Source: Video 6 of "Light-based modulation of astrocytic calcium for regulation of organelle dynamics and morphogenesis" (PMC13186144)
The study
The authors use brief mercury lamp illumination to change calcium in cultured primary rat cortical astrocytes, and film organelles in the same cells to test how different calcium patterns relate to organelle behaviour.

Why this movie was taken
It is one of the movies pairing a calcium sensor with an organelle marker. Astrocytes co-express GCaMP6f (green, brighter when calcium rises) and mito-mCherry (magenta, mitochondria). Left panel, "Resting": before the lamp. Right panel, "Global": the recording with a 10-s lamp exposure (44–46 mW, GFP filter set), the stronger of the two protocols, meant to act on calcium across the whole cell. The two panels play side by side under one clock, 0 to 249 s, although they were recorded one after the other. The blue bars and green block above them probably mark the two recordings and the lamp exposure between them; the paper does not explain them. Acquired every 0.5 s (Airyscan Fast); the file contains repeated frames. Scale bar 5 µm.

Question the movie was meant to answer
How do the mitochondria behave at rest and in the recording with the lamp exposure, and does the calcium signal differ between the two?

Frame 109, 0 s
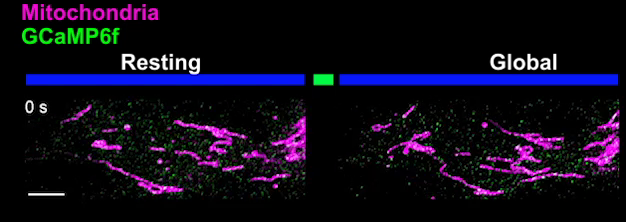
This strip of astrocyte cytoplasm holds a sparse mitochondrial population, mostly separate tubules several micrometres long that lie roughly along the cell's long axis, with a few rounded or short ones between them. They crowd together at one end, probably toward the cell body, and thin out toward the other. Alignment like this usually reflects microtubules: in other work, kinesin and dynein carry mitochondria along them through Miro–TRAK adaptors, while fission and fusion reset their length. Calcium can act on this system because, in neurons, micromolar calcium binding to Miro1 inhibits its link to the kinesin motor (PMC2670979), and because mitochondria take calcium up through the uniporter. Astrocytes release much of their calcium from the ER through IP3 receptors.

The experiment asks whether a lamp-driven calcium change alters mitochondrial movement or shape. At this moment GCaMP6f signal is scattered in both recordings, slightly higher and more evenly spread along the Resting strip than the Global one. The cell may therefore already be mildly active before the lamp. If the lamp came between the recordings, any large rise in the Global one is either already over, not yet begun or too small to see here.

The Global recording appears to show the same region, with several tubules recognisable but rearranged, so mitochondria probably moved or reshaped between recordings. The network starts tubular in both; one frame cannot tell which mitochondria are motile.

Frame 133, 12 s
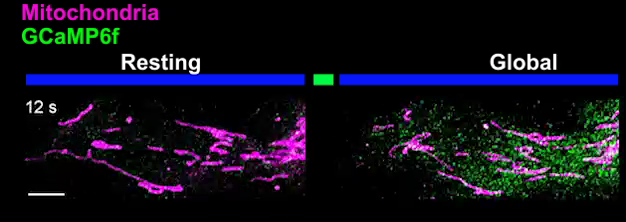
The astrocyte releases calcium spontaneously before the lamp as well as after it. At rest GCaMP6f rises along most of the strip at 1 s, strongest in the middle, and is close to baseline by 3-4 s. In the Global recording the rises already repeat: GCaMP6f brightens along most of the strip at 4 s, is back near baseline by 6 s, and rises again at 12 s, this time strongest toward the mitochondria-crowded end and weak at the sparse end. Repeated release and clearance would fit IP3-receptor opening followed by SERCA and plasma-membrane pumping, but the source is not shown. The uneven second rise could be a wave caught partway or a regional release.

Most mitochondria keep their positions in both recordings. One Global mitochondrion does change: a thin, kinked strand joining the branched cluster at the sparse end to the long tubule beside it comes apart at about 4-5 s, then straightens and lengthens alongside that tubule. Fission or loss of contact followed by motor pulling is likely; it overlaps the 4-s rise, but one coincidence shows no cause. At rest, a thin tubule at the sparse end becomes continuous with the long one; a faint trace was already there, so it may have extended or come into focus.

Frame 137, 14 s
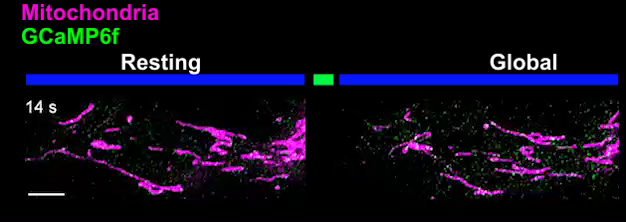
The astrocyte ends its second calcium rise quickly in the Global recording: GCaMP6f drops by about half within a second and is close to its starting level by 14 s. Because the sensor itself needs a few tenths of a second to dim, calcium probably fell at least this fast, which means release stopped and pumping, buffering and diffusion took over. The sparse end never brightens strongly as the rest fades, so a wave advancing toward it becomes less likely and a regional release more likely, although a faster wave, or one from the other direction, could be missed. Resting calcium stays low.

Tubules and a looped mitochondrion keep their places through the decay. The thin strand from the branched cluster, which came apart from the long tubule earlier, is continuous at 13 s but looks interrupted at 14 s. Its outer part is still traceable beside the long tubule, so weak contrast or a small focus change explains this better than fission. Resting mitochondria barely move.

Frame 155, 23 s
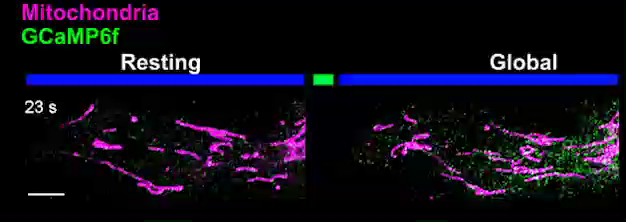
The astrocyte starts another clear calcium rise in the Global recording, about 11 s after the strong one at 12 s. In between it is not silent: GCaMP6f rises modestly through the middle of the strip at 16 s and again at 18-19 s, so smaller releases fill the gap. After a low point at 21 s it increases slightly at the edge of the mitochondria-crowded end at 22 s, then clearly across that end at 23 s, while the sparse end stays dim. Because the 12-s rise was also strongest there, this side probably has the more excitable release sites or receives calcium from the neighbouring cytoplasm. The order makes a wave entering from this end plausible again, though it may stay regional. Resting calcium remains low.

Mitochondria largely hold position in both recordings. Near the crowded end of the Global recording, two aligned tubules separated by a gap at 18 s appear continuous from 20 s onward, before the new rise; they may have fused, or may simply overlap or have come into focus. At rest, the thin extension of the long tubule at the sparse end fades again, consistent with focus change or retraction, so lasting growth looks less likely.

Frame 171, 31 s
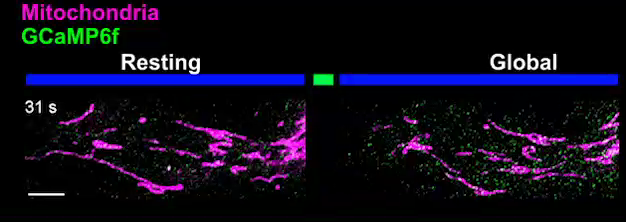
The astrocyte fires its strongest calcium rise so far in the Global recording at 29 s. GCaMP6f brightens at the mitochondria-crowded end and through the middle, with a smaller rise at the sparse end, then falls by half within a second and is near baseline by 31-32 s. The rise at 23 s had faded at the crowded end by 25 s without crossing the strip: the middle dims before the sparse end shows a slight bump at 26 s, so that bump is more likely a separate small release than the front of a wave. The crowded end again gives the largest response, which supports more excitable release sites at or beyond it.

Mitochondria stay mostly in place through this large rise, but near the crowded end a tubule appears to send out a thin tip of about 2 µm between 28 and 30 s. Kinesin (KIF5B) can pull such tubules out of mitochondria in other cells (PMC7478960). The timing overlaps the calcium peak, so this rise at least does not stop the extension. At rest, without a clear calcium rise, the long tubule's thin extension reappears along its length by 29-30 s and is briefly traceable farther outward at 31 s. Because the whole strand brightens together, coming into focus is likelier than growth.

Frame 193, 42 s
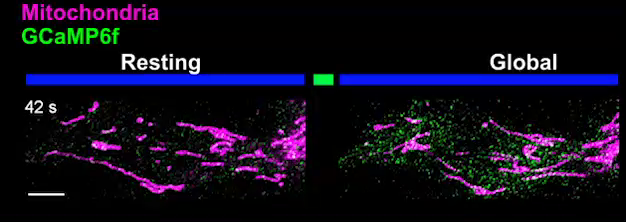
The astrocyte keeps producing calcium rises in the Global recording, but they do not all share one visible pattern. After a quiet spell at 32-34 s, GCaMP6f brightens through the middle and crowded half at 36 s, concentrates at the mitochondria-crowded end at 38 s and falls by 40 s. At 41 s the next rise appears first at the sparse end, and by 42 s it has spread through the middle, with the crowded end only moderately raised. That order fits release starting in the outer strip and advancing toward the crowded end. The crowded end is therefore not the only initiation site, although it gave the larger rises earlier. Resting calcium stays low.

Near the crowded end, the thin mitochondrial tip advances about 2 µm more toward the neighbouring cluster, mostly by 38 s, then holds. Motor-driven extension is likely, and these rises evidently do not prevent it; contact does not prove fusion. At rest, the faint outer part of the long tubule's extension is lost again over 2-3 µm within a few seconds, favouring focus change or reversible extension over lasting growth.

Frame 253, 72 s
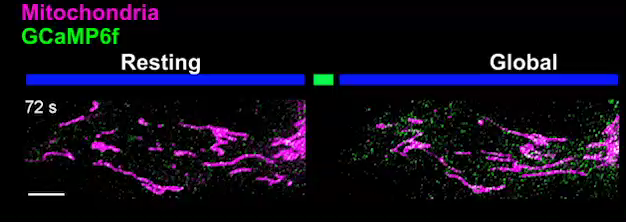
The astrocyte signals more often in the Global recording, though with smaller peaks than at 12 and 29 s. GCaMP6f rises at about 45, 48, 53, 56, 60, 66 and 70 s, and between several of these it does not fall back to its earlier low. The largest, at 60 s, is strongest at the mitochondria-crowded end; the one at 70 s spreads more through the middle and sparse end. Release that returns before clearance is complete, from partly refilled stores or desensitised IP3 receptors, could explain frequent but smaller rises. At rest only a brief local rise at the sparse edge is seen, at 46 s.

Mitochondria remodel at rest while calcium is low. The long tubule shows a narrow gap of about 1 µm near its sparse end from about 62 s, and between 69 and 70 s the outer piece springs back, widening it to about 2.5 µm. Fission followed by recoil of a tubule under tension is likely. Near the crowded end, neighbouring segments form one tubule roughly 10 µm long by 72 s, by fusion or end-to-end contact.

In the Global recording, the thin tip's contact with the cluster fades by 47 s, arguing against stable fusion there. The thin strand from the branched cluster still runs beside the end of the long tubule.

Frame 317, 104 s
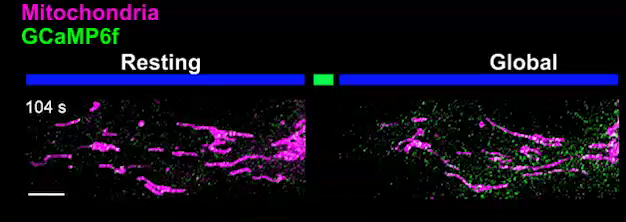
The astrocyte fires a strong calcium rise across the whole strip at 87 s in the Global recording, including the sparse end, which brightens more than at any earlier time. Rises at 79-81 and 95 s stay mainly in the middle and mitochondria-crowded half, whereas the one at 103 s appears first at the sparse end at 102 s before filling the middle and crowded half. The outer strip is therefore less often recruited but remains excitable. At rest the cell produces another spontaneous rise at 89-90 s, strongest in the middle and nearly cleared by 93 s.

At rest the long tubule breaks a second time, near its middle, between 78 and 80 s, about 10 s before that rise. The gap persists, and by 104 s the fragment lies at a different angle from the rest, so fission is more likely than defocus. The piece left by the earlier break stays separate and its outer end lengthens outward by about 2 µm, while its inner end hardly moves; this looks like a tip being pulled out, more than the whole piece being carried.

In the Global recording, a tubule's faint tip intermittently reaches the crowded cluster, as at 98 s but not clearly at 104 s. The tubule below it shows an intermittent gap near its end at 102-104 s.

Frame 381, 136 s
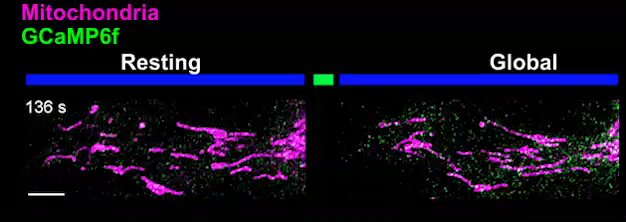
The astrocyte remains calcium-active in the Global recording. A broad rise at 111 s fills the middle and mitochondria-crowded half and reaches the sparse end; after a quieter spell around 115-117 s, smaller rises follow at about 119, 124, 127 and 134 s. At 124 s the middle and crowded half brighten together, by 127-128 s the signal is strongest at the crowded end, and at 134 s it is strongest in the middle. No single starting point explains this mixture. Resting calcium stays low.

At rest, a thin curved strand bridges the outermost tubule and the neighbouring cluster from 106 s, looks looped at 126-130 s and bridges them again at 136 s, while the tubule's outer end draws inward by about 1 µm between 112 and 120 s. Membrane tethering or fusion with motor pulling is plausible, but matrix continuity is unproven.

Two Global tubules also appear to divide. Near the crowded end, the intermittent gap becomes lasting by about 118 s and leaves a separate end piece of a few micrometres. Near the sparse end, the thin strand from the branched cluster turns beaded and shows a gap from about 132 s. Both look like fission, though the thin strand could partly leave focus. The rest of the network keeps its layout, giving no sign of widespread fragmentation.

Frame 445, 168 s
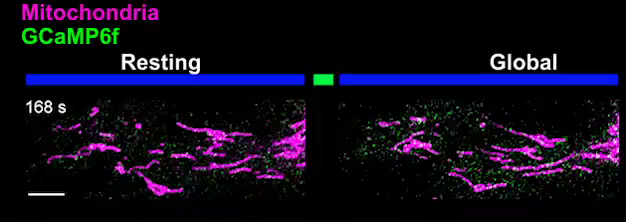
At rest the astrocyte produces another spontaneous calcium rise, about 50 s after the one at 90 s. GCaMP6f brightens first in the middle of the strip at 141 s, spreads toward both ends at 142 s and is near baseline by 143 s, so release here begins away from the crowded end. In the Global recording, broad rises at 145 and 155 s are each cleared within two to three seconds; a small rise at the crowded edge follows at 162-163 s, and a weak one reaches the outer strip at 168 s.

Resting mitochondria stay in place through the brief rise. A tubule near the middle extends its thin tail by about 2 µm by 152 s; a neighbour then sends a tip toward it that appears to touch it from about 159 s. By 164-168 s the neck between the tail and its parent has thinned and is sometimes hard to see, which could be impending fission or loss of focus. The tail was already extending before 141 s, so calcium need not have triggered this.

In the Global recording the thin strand from the branched cluster stays broken: its stump shortens toward the cluster, leaving a gap of almost 3 µm by 150 s with a small bead between the ends. Fission is now likelier than defocus. The separate end piece near the crowded end also stays apart.

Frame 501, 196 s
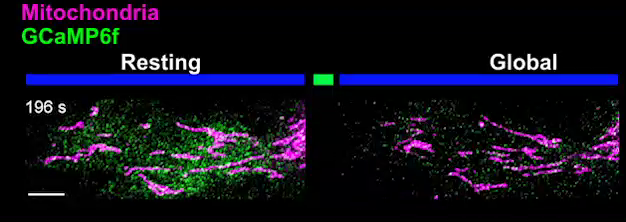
At rest the astrocyte produces its largest calcium rise, about 54 s after the previous one: GCaMP6f is low through 195 s, then bright along most of the strip at 196 s, strongest through the middle and as bright as any rise in the Global recording. Large spontaneous release is therefore within this cell's normal range, so the difference from the Global recording is mainly frequency.

In the Global recording, a broad rise at 175-176 s reaches the outer strip and is cleared by 178 s; another at 182 s is strongest toward the mitochondria-crowded end with only weak outer signal, and is low again by 184 s.

The resting tail straightens from 171 s and lengthens to a tubule of roughly 7-8 µm by about 180 s. It is still connected to its parent at 170-177 s, then separates from it at about 178-179 s, and a gap also opens between it and the neighbour that had touched it. It has therefore become an independent mitochondrion, most likely by extension and fission, without lasting fusion. Near the crowded end a folded resting tubule opens out and meets its neighbour end to end by about 192 s, possibly fusing. All this precedes the large rise.

In the Global recording the separate end piece near the crowded end folds into a small loop by 182-184 s, after a thin thread toward the cluster shows at 175-178 s.

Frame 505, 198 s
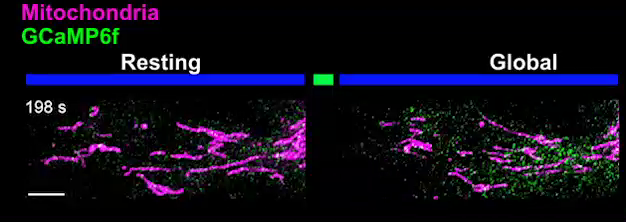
The astrocyte clears even its largest resting calcium rise within about two seconds: GCaMP6f is bright through the middle of the strip at 196 s, about half as strong at 197 s, and near baseline at 198 s. Spontaneous rises before the lamp are therefore about as brief as isolated ones in the Global recording, so pumping and buffering probably remove calcium about equally well in both, and the difference still looks like one of how often release is triggered.

In the Global recording a new rise begins about 15 s after the one at 182 s. GCaMP6f is raised through the middle and weakly toward both ends at 197 s, then concentrates in the middle and crowded half by 198 s as the outer strip dims. A wave toward the crowded end could explain this order, which also appeared at 41-42 s and 102-103 s, as could faster clearance in a thinner outer strip.

Mitochondria hold position and shape through both the decay and the new rise, so neither has an immediate visible effect on them.

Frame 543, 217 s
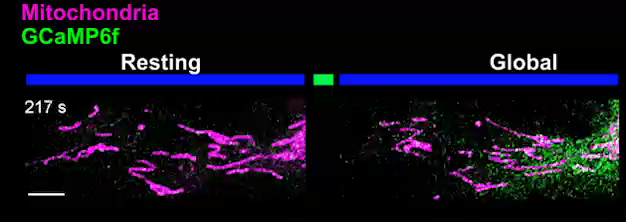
The astrocyte goes quiet, then fires two different calcium rises in the Global recording. GCaMP6f is low from 200 to 210 s; a weak rise then starts at the sparse end at 212 s and reaches the middle and crowded half at 213 s, consistent with a wave running inward. After a brief pause GCaMP6f is bright across the mitochondria-crowded half at 217 s, most at its edge, while the outer strip stays dim. This gradient fits calcium entering from that end or local release there, perhaps after stores refilled. Rises can therefore begin at either end within a few seconds. The pale mitochondria probably reflect overlap with bright GCaMP6f, so they do not show matrix uptake. Global mitochondria keep their layout.

Remodelling is clearer at rest in this interval, with calcium low. Between 201 and 208 s, two tubules lying nearly end to end near the middle separate: the newly independent one shortens and folds back on itself, while the long one toward the crowded end withdraws by about 3 µm. Recoil after a contact or tether was lost is plausible, as is motor pulling. At the sparse end, the outer tubule straightens and sends a thin tip outward by 204-210 s, so shape changes there also need no large calcium rise.

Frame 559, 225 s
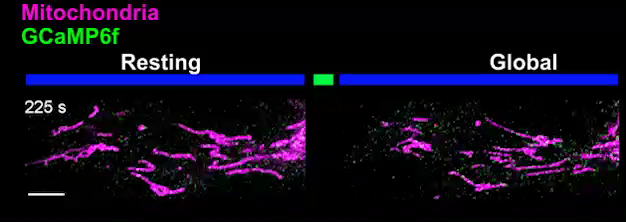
The astrocyte ends this calcium rise in the Global recording without carrying it into the outer strip. GCaMP6f is already weaker at 218 s, lingers longest at the mitochondria-crowded edge and is near baseline by 220 s, staying low and patchy to 225 s. The sparse end does not brighten clearly as the rest fades, which favours regional release, or a wave that died out there, over one that crossed the strip. Clearance is again quick, so pumping and buffering still cope after many rises. Mitochondria lose their pale look as GCaMP6f dims, supporting overlap as its cause, and they keep their layout.

At rest, with calcium low, two short tubules near the middle that lay almost end to end are still separated by a small gap at 220 s, appear continuous by 222 s and stay so at 225 s; contact, fusion or a focus change could explain this. At the sparse end, the outer tubule's tip remains visible, with thin strands alongside it.

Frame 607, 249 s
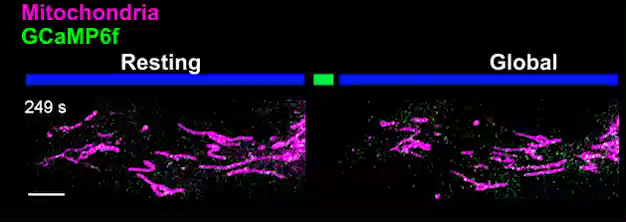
The astrocyte keeps oscillating to the end of the Global recording. GCaMP6f rises in the middle and crowded half at 229-230 s and in the sparse end at 231 s, an order that fits a wave running outward, then stays near baseline from 233 to 242 s. A broad rise at 244 s, covering the middle and mitochondria-crowded half with some outer signal, fades by 247 s. At rest, a weak rise appears in the middle at 232 s, reaches the sparse end at 233 s and clears by 235 s, again starting away from the crowded end.

Global mitochondria remodel near the crowded end at 226-230 s. A tubule of the crowded cluster bends out to meet the separate folded piece and stays joined or overlapping with it, while the nearby thin tip no longer reaches the cluster. Fusion is possible but contact alone would look the same. Another tubule's thin tail disappears and returns several times, so defocus or weak contrast is likelier than fission. At rest, the outer tubule's faint tip also comes and goes, still visible at 242 s and shorter at 246-249 s.

Overall, calcium rises are far more frequent in the Global recording, yet mitochondria extend, divide and make contacts in both, to a similar visible extent. One cell filmed sequentially cannot establish that the lamp caused the calcium difference.

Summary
The astrocyte keeps tubular mitochondria along its long axis, crowded toward one end, while its cytosolic calcium rises and is cleared within seconds. At rest, clear rises come at 1, 90, 142, 196 and 233 s, mostly strongest in the middle. In the Global recording about 30 rises can be counted, typically 4-11 s apart, and between 42 and 82 s the signal often does not settle between them. Some reach the whole strip (4, 29, 87, 111 s); others stay mainly in the mitochondria-crowded half (23, 217 s). This movie does not show the calcium source, but in the study's Video 5 IP3-receptor knockout astrocytes show no repeated rises after the lamp, whereas control cells do.

Mitochondria mostly hold position but remodel individually. At rest the long tubule breaks at 62-70 s and again at 78-80 s, and a tubule near the middle sends out a tail that becomes independent by about 180 s. In the Global recording, a thin tip advances from 28 to 38 s, a tubule near the crowded end divides by 118 s, and a thin strand breaks at 132-150 s. Calcium rises coincide with no collective arrest, rounding or fragmentation.

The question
The movie answers this partly. The calcium signal differs mainly in frequency: about 30 rises against five in the same 249 s. Resting rises are as brief, and the one at 196 s is as bright as any Global rise. Mitochondria in both recordings keep their tubular form, with local extension, contact and apparent breakage. Their images change by a similar amount over 20 s (correlation 0.88 at rest, 0.89 in Global). I see no calcium-linked change, but subtle motility differences would need tracking. The lamp exposure itself is not visible. The study's Video 2 shows the same contrast in another cell, but also with rest filmed first, so fixed order still cannot separate the lamp's effect from time or accumulated imaging light.

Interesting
1. Global rises can start at either end: the sparse end leads at 41, 102 and 212 s, the crowded end at 3, 22 and 217 s. Several release sites probably share the strip, instead of one pacemaker. Confidence: moderate, since order is read at 1-s steps. Test: faster ratiometric imaging with an ER or IP3-receptor marker, and local IP3 uncaging.

2. Apparent fission occurs both in low calcium and amid frequent rises. The resting tubule springs apart by over 1 µm within a second at 69-70 s with calcium low, so a large cytosolic rise is not needed, although ER-mitochondria microdomains would be missed. Confidence: moderate, as defocus remains possible. Test: volume imaging with Drp1 and ER markers, BAPTA loading and a photoactivatable matrix protein to check continuity.

3. About six times more calcium rises leave mitochondrial remodelling visibly similar, although micromolar calcium inhibits Miro1's motor link in neurons (PMC2670979). Rises lasting one or two seconds may be too brief or too small to hold mitochondria still. Confidence: low, from one cell. Test: tracking in many cells with calibrated calcium, sustained calcium elevation, and calcium-insensitive Miro1.

